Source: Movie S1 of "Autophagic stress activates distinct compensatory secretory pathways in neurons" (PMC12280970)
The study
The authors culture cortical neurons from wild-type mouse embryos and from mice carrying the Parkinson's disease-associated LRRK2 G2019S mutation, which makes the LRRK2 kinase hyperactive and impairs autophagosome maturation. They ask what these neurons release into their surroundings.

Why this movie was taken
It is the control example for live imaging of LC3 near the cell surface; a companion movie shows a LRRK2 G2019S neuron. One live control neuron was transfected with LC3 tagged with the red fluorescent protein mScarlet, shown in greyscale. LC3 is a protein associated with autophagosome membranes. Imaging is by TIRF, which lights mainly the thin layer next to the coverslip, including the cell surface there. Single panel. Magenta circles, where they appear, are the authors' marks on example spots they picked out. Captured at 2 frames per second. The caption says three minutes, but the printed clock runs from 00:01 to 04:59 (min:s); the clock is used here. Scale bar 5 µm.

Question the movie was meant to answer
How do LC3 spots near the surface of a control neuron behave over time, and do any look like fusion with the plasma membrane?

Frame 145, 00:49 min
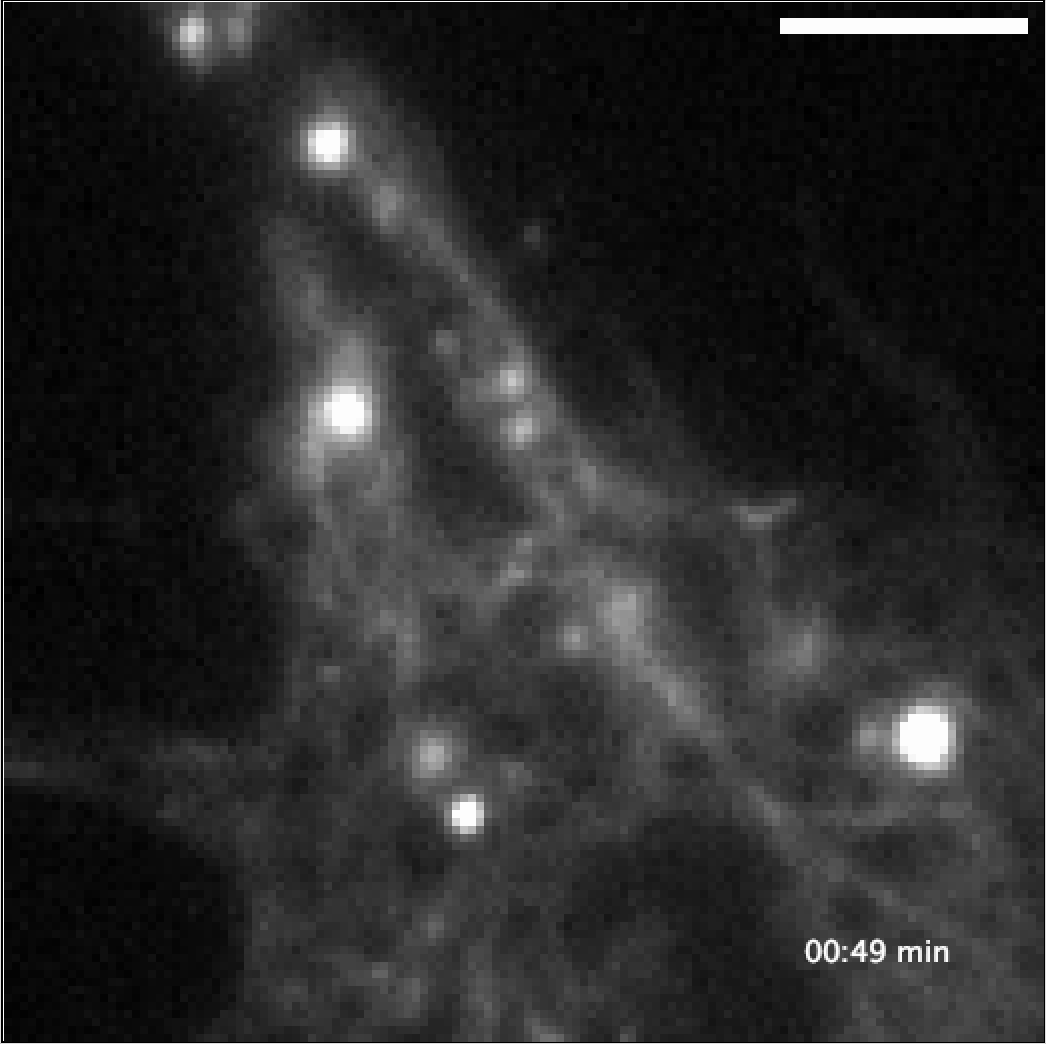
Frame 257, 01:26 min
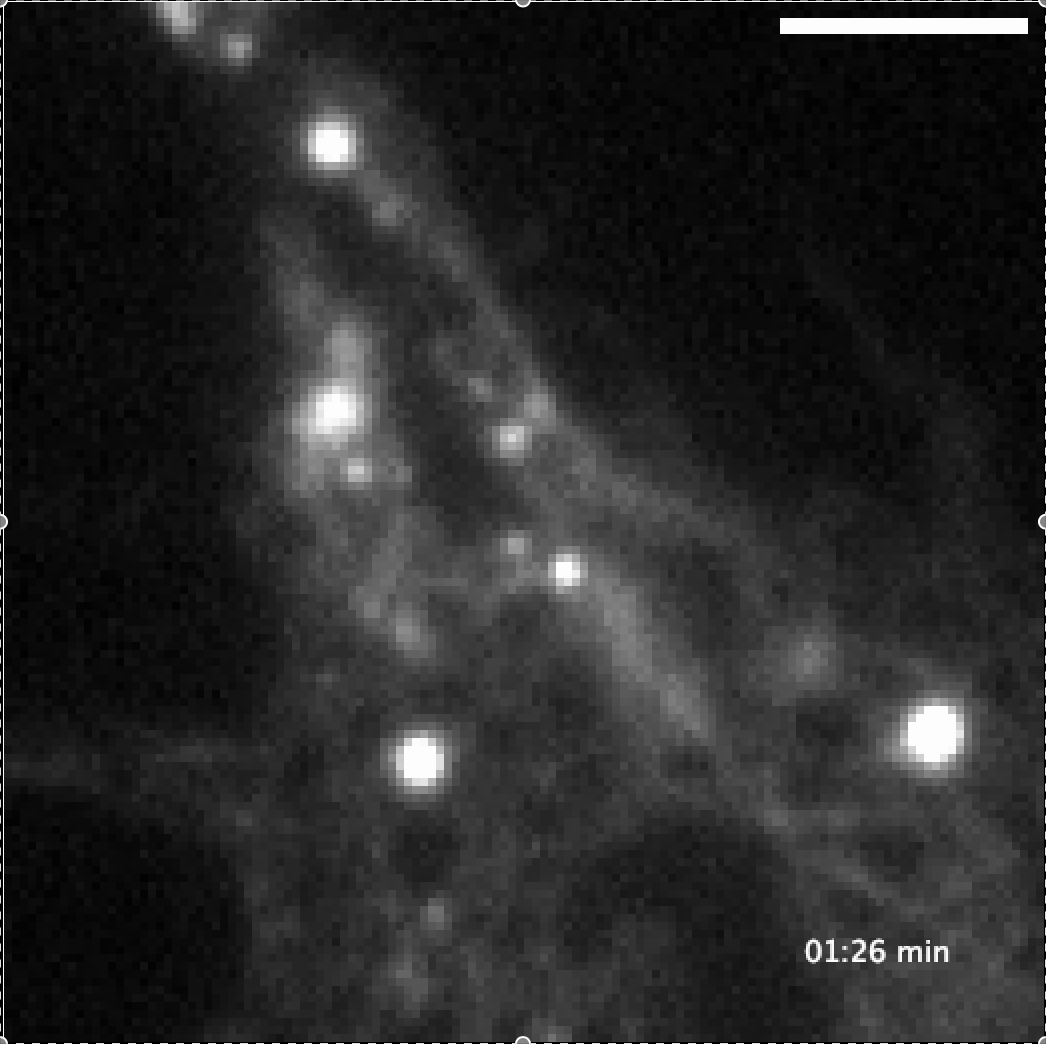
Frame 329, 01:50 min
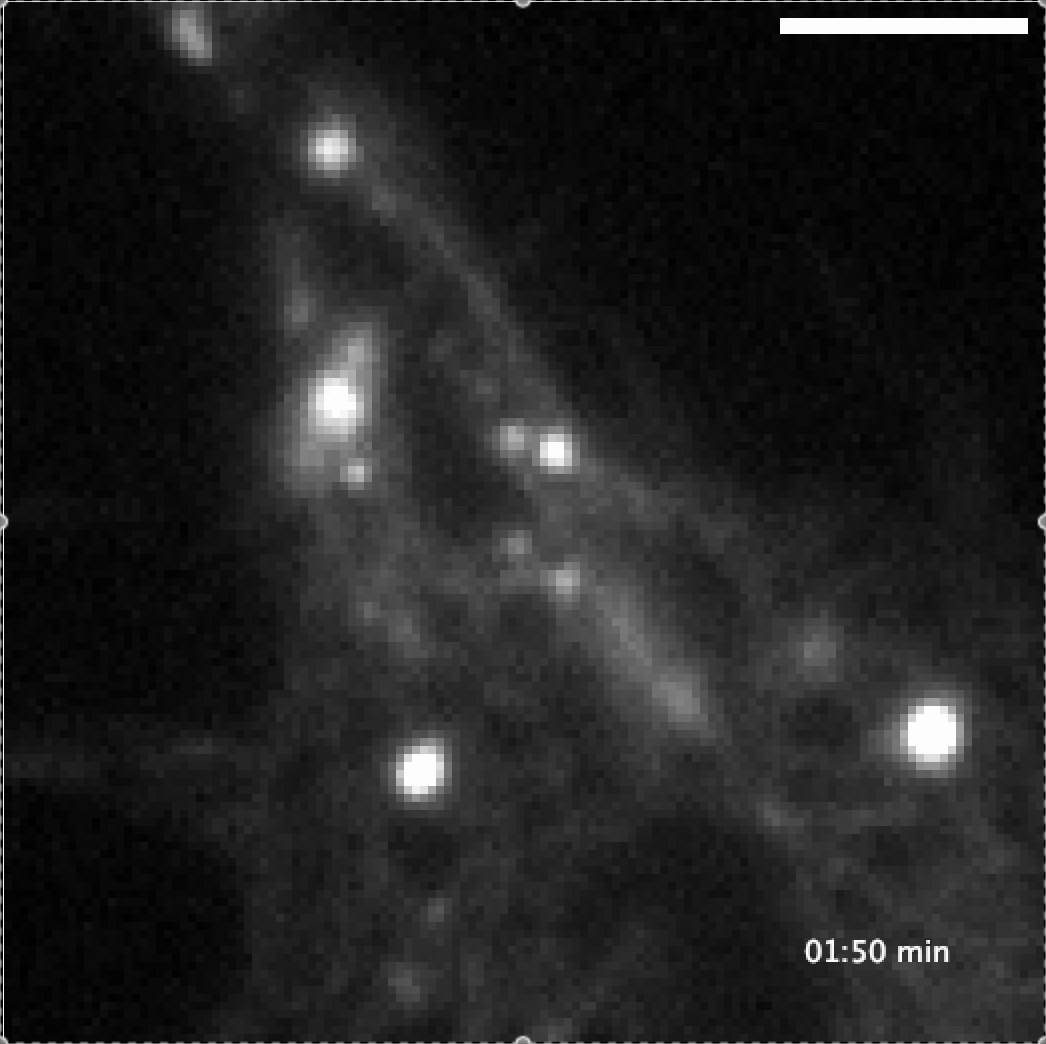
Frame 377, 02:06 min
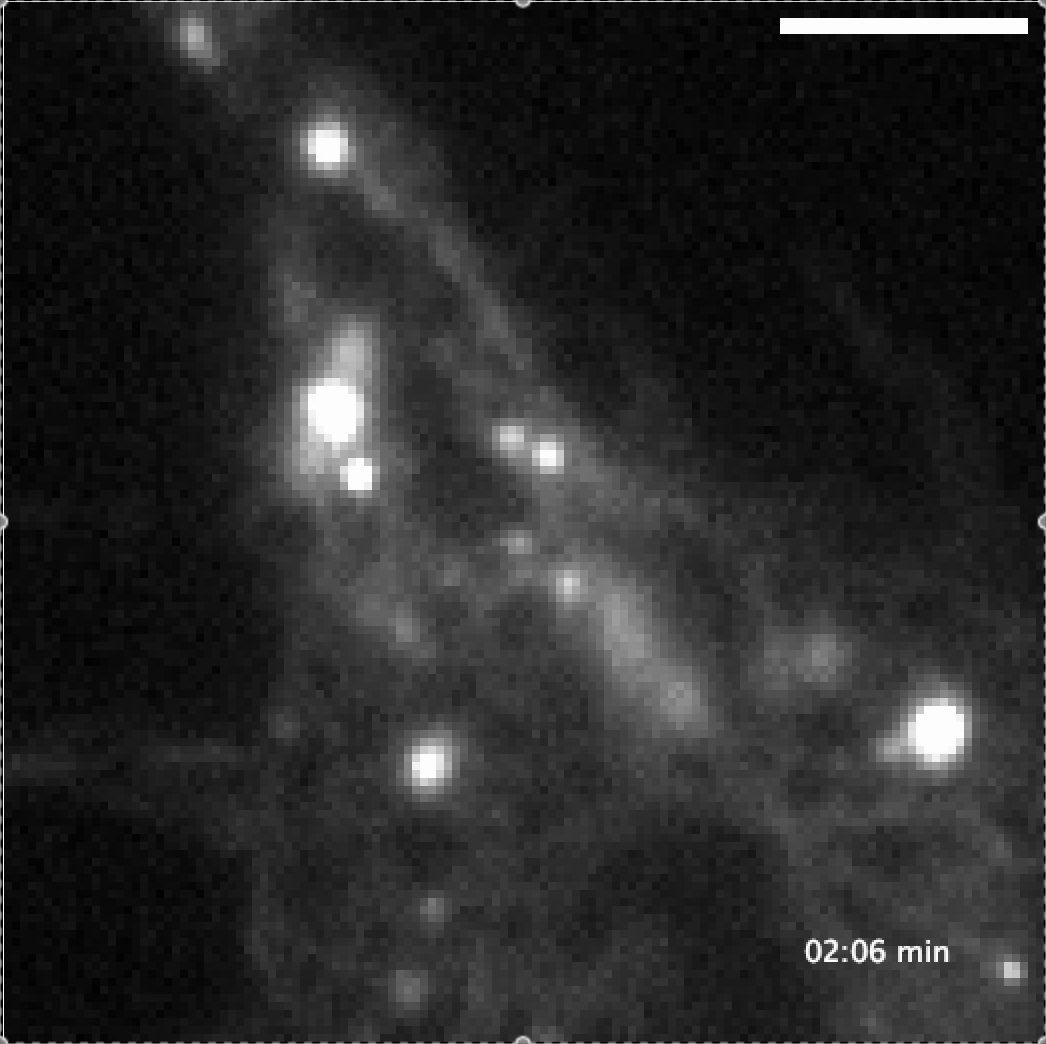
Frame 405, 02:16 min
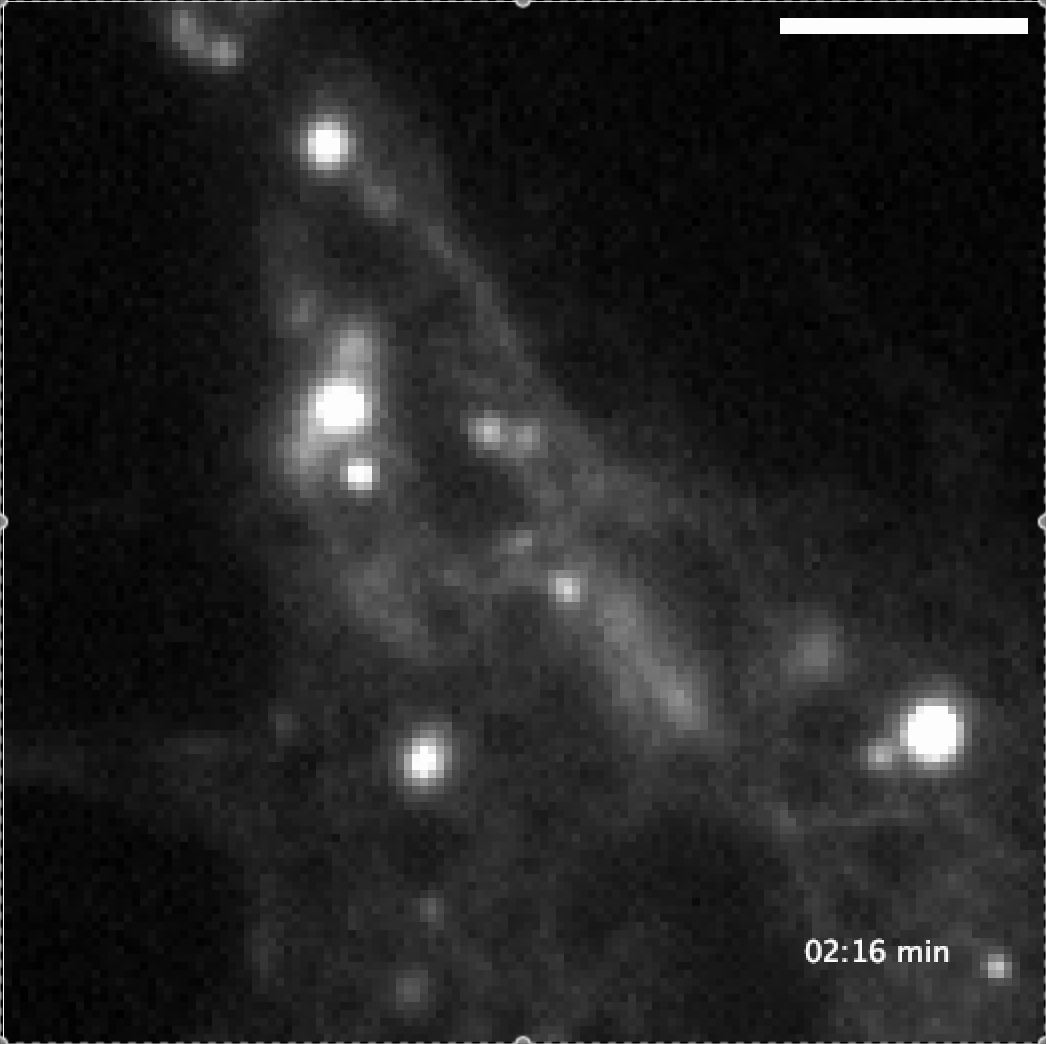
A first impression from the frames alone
A second large LC3 compartment builds up over about three minutes and draws closer to its large neighbour. Seen: a haze around 0:44-0:52 becomes compact by 2:40, bright by 3:25 and near-saturated by 4:00, then holds. Its centre also shifts by somewhat under 1 µm toward the older large compartment, so their spacing falls from about 3 to about 2.3 µm. Other spots appear in seconds and fade; this one gains over minutes and does not reverse. Established: autophagosome assembly takes minutes. Inference: this is the best candidate here for real LC3 accumulation (assembly, or LC3 lipidation on an existing organelle). Slow settling or clustering could look the same.

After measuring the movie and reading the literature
A blurred LC3 compartment sharpens and brightens
In one live neuron a blurred patch of LC3 turned over about three minutes into a sharp bright compartment beside another one, and its shape and motion fit an existing compartment moving toward the coverslip better than one being built, though depth was not measured.

Depth was not measured here, and no marker tells one LC3 membrane from another, so the cause below is inferred from one compartment in one neuron.

The first reader saw a second large LC3 compartment build up beside an older one and took it as the best candidate for real LC3 accumulation. The appearance is real. Relative to cytosol it brightened about 6.5-fold by 4:07, and the spacing to its neighbour fell from 3.4 to 2.3 µm because the new one moved. The rise was stepped, a faint haze was there from the start, a whole-field dimming at 2:41-2:51 distorts the raw curve, and the top is clipped by the display.

The early phase does not look like assembly. In sensory-neuron axons LC3 puncta enlarge to about 1 µm over three minutes. Here a haze about 1.5 µm wide narrowed to about 0.95 µm, with fitted total signal nearly flat between about 44 and 150 s, as for a body coming into focus. One of three other spots that could be fitted makes the same change in both directions, and this holds after 120 s, when no other spot is joining it. The other two kept a constant width.

The later rise, at constant width, could be added LC3. Two measurements point to movement. At 4:20-4:22 the compartment alone lost about 40% of its signal and recovered within some three seconds while its centre slid back along its path. From 3:10 its brightness followed its position (r = 0.86, shifted-control maximum 0.37), and dimming a fixed spot in the real image did not reproduce the slide. Against this, the compartment did not widen during the dip, the other three spots show little or no such coupling and with opposite sign, and the coupling weakens to 0.67 and 0.49 against a reference spot.

I put an existing compartment moving obliquely toward the coverslip at about 70%, LC3 added in place at 15% and assembly at 8%. No merging was seen in 32 sampled frames.

The paper counts only bursts decaying over 10-120 s, and no text, figure or supplement I read describes this compartment. Slow brightening of spots entering the evanescent field is already described for secretory vesicles. In the mutant movie two fitted spots persist but begin compact. The practical message is ordinary: a slow LC3 gain in TIRF alone should not be read as LC3 accumulation.

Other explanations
1. LC3 lipidation added to an existing organelle, alone or on top of approach (about 15%). For: cytosol-normalised signal rises about 2-fold at constant width after 190 s, and no defocus accompanies the dip. Against: constant-width swings up and down also occur in H, and a 40% loss regained in 3 s is too fast for LC3 exchange (inference). No marker; untested.
2. Assembly of a new autophagosome (about 8%). For: LC3 puncta in DRG axon tips enlarge over about three minutes to about 1 µm (PMC6634969). Against: B narrows from haze instead of enlarging from a small punctum; the reversible dip. A haze of unresolved small membranes condensing cannot be excluded.
3. Coalescence of small spots (about 4%). One small spot sits left of B at about 3:59-4:05 but fades without visibly entering B; 0 mergers seen in 32 sampled frames. Only sampled frames were checked.
4. Global focus, illumination or display change only (about 3%). Real at 161-200 s, and short-term B correlates with cytosol at 0.6, but B/cytosol rises about 6.5-fold while F/cytosol rises about 1.6-fold.

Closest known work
PMC1876815 (opened at matching passages) is nearest: TIRF of chromaffin granules; its movie legend says vesicles 'may enter or leave the evanescent field as can be seen by a slow increase or decrease of individual fluorescent spots'. Same: slow spot brightening read as axial entry. Differs: secretory granules, not an about 1 µm LC3 compartment in a neuron. Left as new: only this single example.
PMC6634969 (opened at matching passages): GFP-LC3B puncta in DRG axon tips enlarge over about three minutes to a 1 µm autophagosome. Same: timescale and final size. Differs: axon tip, enlarging rather than narrowing.
PMC10791558 and PMC10561555 (not opened, openings only): ATG8/LC3 conjugation to single membranes of stressed or damaged lysosomes; relevant to rival 1, but no stress was applied here.

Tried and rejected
Spot linking in Movie S2 mostly tracked the static bright cytosol mesh and gave no usable count; two spots were fitted instead, whose early values are mesh. The tracker for cluster G failed (jumping widths) and was discarded; an earlier script crashed. A is clipped in nearly all frames, so the proposed A versus B normalisation is impossible. Detrended intensity correlations of B with C, F, G and H were weak (0.04-0.40). Position-brightness coupling was tested as a general sign of depth motion and did not generalise: clear in B only, 1 of 4.

